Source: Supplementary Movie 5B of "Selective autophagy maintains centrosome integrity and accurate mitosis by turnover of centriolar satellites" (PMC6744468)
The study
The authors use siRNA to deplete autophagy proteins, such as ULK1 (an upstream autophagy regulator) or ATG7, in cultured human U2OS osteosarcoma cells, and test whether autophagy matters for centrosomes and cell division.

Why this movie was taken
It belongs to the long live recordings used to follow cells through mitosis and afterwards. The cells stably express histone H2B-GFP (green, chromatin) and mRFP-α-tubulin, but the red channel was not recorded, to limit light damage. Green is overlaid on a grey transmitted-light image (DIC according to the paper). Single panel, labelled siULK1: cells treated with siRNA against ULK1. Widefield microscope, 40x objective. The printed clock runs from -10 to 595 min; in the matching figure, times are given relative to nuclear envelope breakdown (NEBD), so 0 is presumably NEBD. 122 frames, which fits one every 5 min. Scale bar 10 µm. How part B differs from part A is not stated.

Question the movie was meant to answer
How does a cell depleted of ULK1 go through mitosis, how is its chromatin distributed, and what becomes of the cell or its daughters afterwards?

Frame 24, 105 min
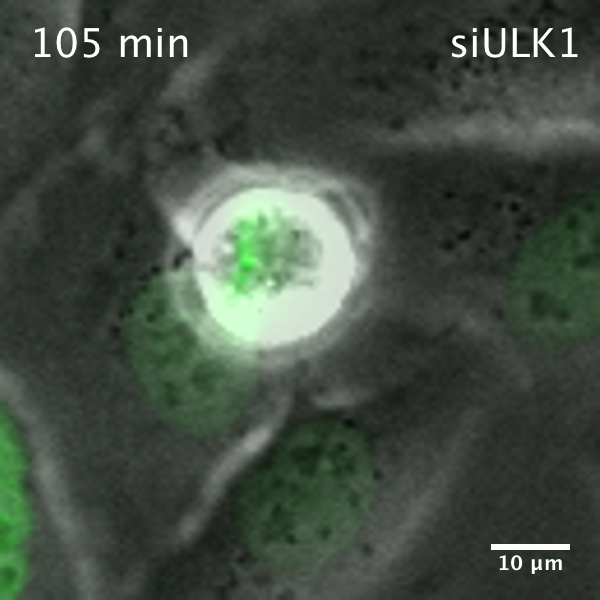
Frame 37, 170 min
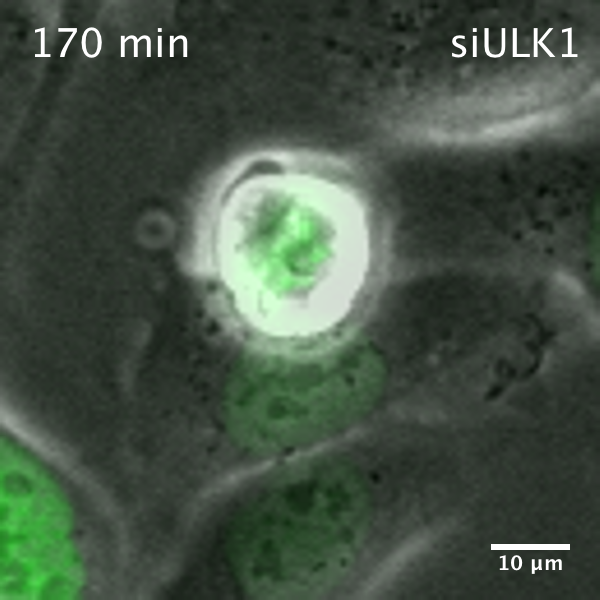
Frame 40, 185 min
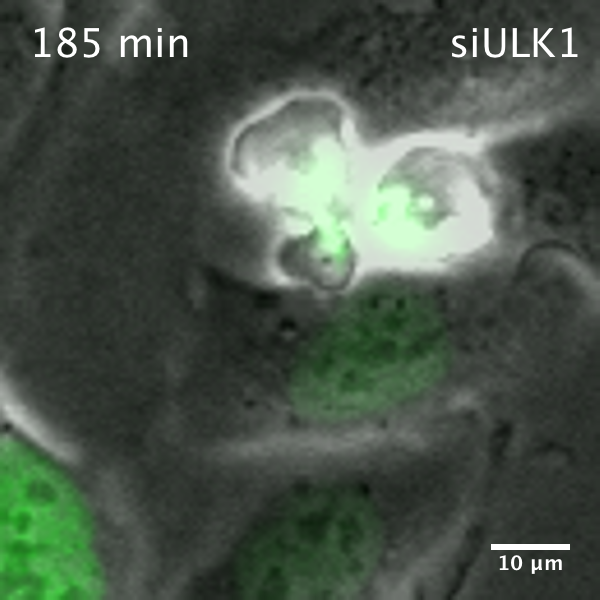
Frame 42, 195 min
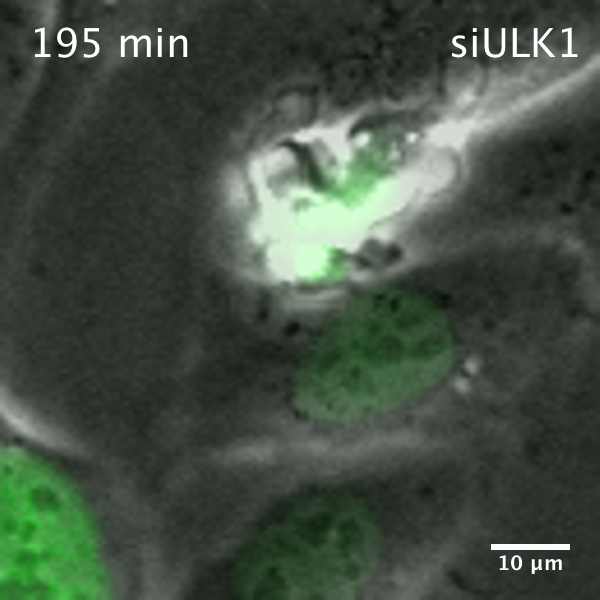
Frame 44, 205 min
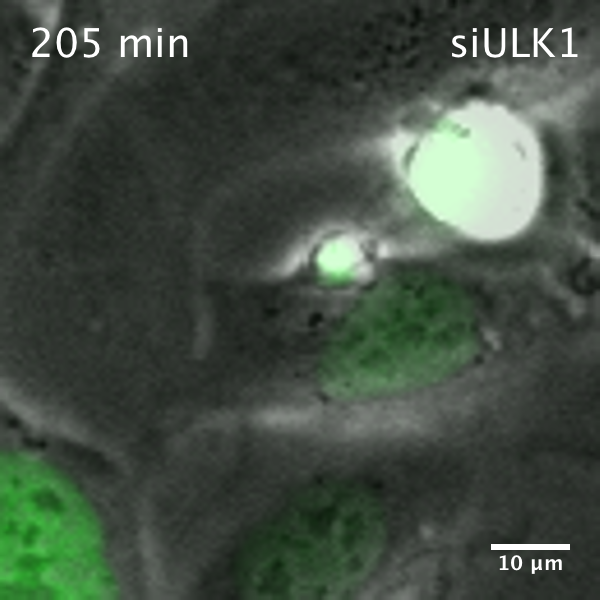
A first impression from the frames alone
A tight single plate is held, then lost shortly before a three-way separation. Seen: the chromosomes form one sharp plate at about 115–150 min, loosen at 155–170 min, appear as a mottled mass at 180 min and lie in separating lobes at 185 min. A spindle with open extra poles from the start would be expected to show a branched figure earlier. The order suggests that clustered poles came apart late, or that cohesion weakened during the arrest and centrioles separated, as described in other held human cells (PMC3149067). In the second case multipolarity would result from the delay and would not need surplus centrosomes at entry. Plate rotation toward face-on could explain the loosening alone.

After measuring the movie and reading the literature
Chromosome plate probably tilted; break-up not shown
In one ULK1-depleted cell the tight line of chromosomes seems to come loose about half an hour before an uneven division, but the whole sequence fits a disc of chromosomes tipping over at least as well as a plate breaking up, so the movie cannot date when extra spindle poles appeared.

One ULK1-depleted U2OS cell stays in mitosis for about three hours, then divides its chromatin into three unequal bodies. The first reader saw a tight plate that loosened before separation and proposed late pole opening or failing cohesion.

The limits come first. Poles were not recorded, there is no z-stack, and the case is 1 of 1 cell: Movie 5A is the same cell without the overlay. None of 4 independent movies opened repeats it in the frames sampled.

The change is real. The bar is 4.3–5.5 µm wide at 115–150 min and 8.6–9.8 µm at 165–180. But the plate was equally broad at 65–70 min and narrowed first. Its blur also changed sides: sharp left edge and faded right before 125 min, equal edges at 130–150, then the reverse (index from +0.49 through 0 to -0.45). Length and summed signal stay roughly constant. A disc turning through edge-on would do this, and simulated tilts of 20–60 degrees cover most of the widths with the right sign.

Several results go against this or weaken it. Simulated displacement of most chromatin to one side, with no tilt, gives the same late widths and indices; only symmetric scatter is ruled out. The late index is weaker than tilt alone predicts for that width. My fragment counter finds nothing even in simulated scattered plates, so finding no escaping chromosomes means little. Sharpness of the neighbouring nucleus is good at 155–160 min but lower at 165–180, though no lower than when the plate was tight. What favours tilt is the mirrored early phase, which dispersal does not explain. I put tilt at about 70%.

The inference about timing is therefore not supported. Loss of the bar does not date pole opening, and one bar in one focal view does not prove two poles. In siATG7 movie 3A a branched figure is visible from 60–75 min.

The paper prints this cell in Fig. 2a but skips from 5 to 175 min. It reports fragmentation soon after envelope breakdown and negligible centriole disengagement. In the cohesion-loss paper extra poles come 60–344 min after scatter; here lobes appear about 30 min after widening. Spindle rotation with delay is known after loss of autophagy-linked BAG3–HSPB8, and in some controls.

Nothing new is established. A two-pole plate whose pole splits late remains possible (12%); tubulin or centrin imaging in 3D would decide it.

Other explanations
1. Clustered or fragmented poles opening after about 150 min and pulling chromatin to one side (about 15%). FOR: one-sided dispersal reproduces the late numbers; lobed separation follows within about 30 min; knockdown gives extra poles. AGAINST: does not explain the mirrored early broad state. Untested: poles not recorded.
2. Cohesion weakening, then centriole separation (about 7%). FOR: 150 min is near the 164±50 min mean time from NEBD to scattering in HeLa with CENP-E inhibitor, and rotation can follow scattering there. AGAINST: extra poles there came 60–344 min after scatter, while lobes appear here about 30 min after the widening; the source finds centriole disengagement negligible in siULK1 multipolar cells (36 cells). Absence of escaping fragments cannot be used.
3. Focus change of the stage (about 6%). The control is inconclusive: neighbour edge steepness is 0.40 at 145–150 and 0.55/0.51 at 155–160, arguing against a jump at onset, but falls to 0.29, 0.31 and 0.36 at 165, 175 and 180; equally low values (0.28–0.29) occur at 115–130 when the plate was sharp. A reversing blur side is not expected from focus alone if the plate is fixed.
4. Overlay or codec fault (about 2%). Clipping and odd/even background noise are real, but the change is in 5A too.
Separate and compatible with tilt: multipolar from early, with the figure viewed so that it looks like a bar. 3A (1 siATG7 cell) has a branched figure with separate tubulin foci from about 60–75 min. Untested in this cell.

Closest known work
NEAREST for the first reader's idea: PMC3149067 (opened). Same: plate changes after long metaphase, spindle rotates, extra poles and separated centrioles. Differs: H2B masses leave first, cells stay arrested, extra poles 60–344 min later. It also reports mild rocking in 35% of plate-holding cells after cohesin removal was blocked.
NEAREST for my reading: PMC4619738 (opened). Same: z-axis spindle rotation with delay when an autophagy-linked pair, BAG3–HSPB8, is depleted in HeLa (about 53% of BAG3-depleted cells; about 20% of controls rocked); its abstract says similar defects for p62. Differs: not ULK1 or ATG7; tied to actin. A search of its text for ATG5 or ATG7 found nothing.
PMC6744468 (source, opened): same cell, outcome only.
PMC3226445, PMC4198083 (abstracts only): pole fragmentation after Aurora-A loss in U2OS; bipolar spindles fragmenting after CENP-W loss.
LEFT AS NEW: nothing established; only an untested possible order of events in one cell.

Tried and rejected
5B green-minus-red dropped for 5A because of clipping. First watershed segmentation jumped between objects and stopped at frame 38. Haze asymmetry was unstable late (+0.08 at 165, -0.10 at 170 min) because the peak of a flat-topped profile jumps; replaced by edge steepness. Frame 38 segmentation failed in a check and was redone. Neighbour sharpness first alternated with odd/even noise; second version is still noisy. Fragment counting withdrawn after failing its positive control. Simulated scatter was at first only symmetric; the one-sided version weakened my case.

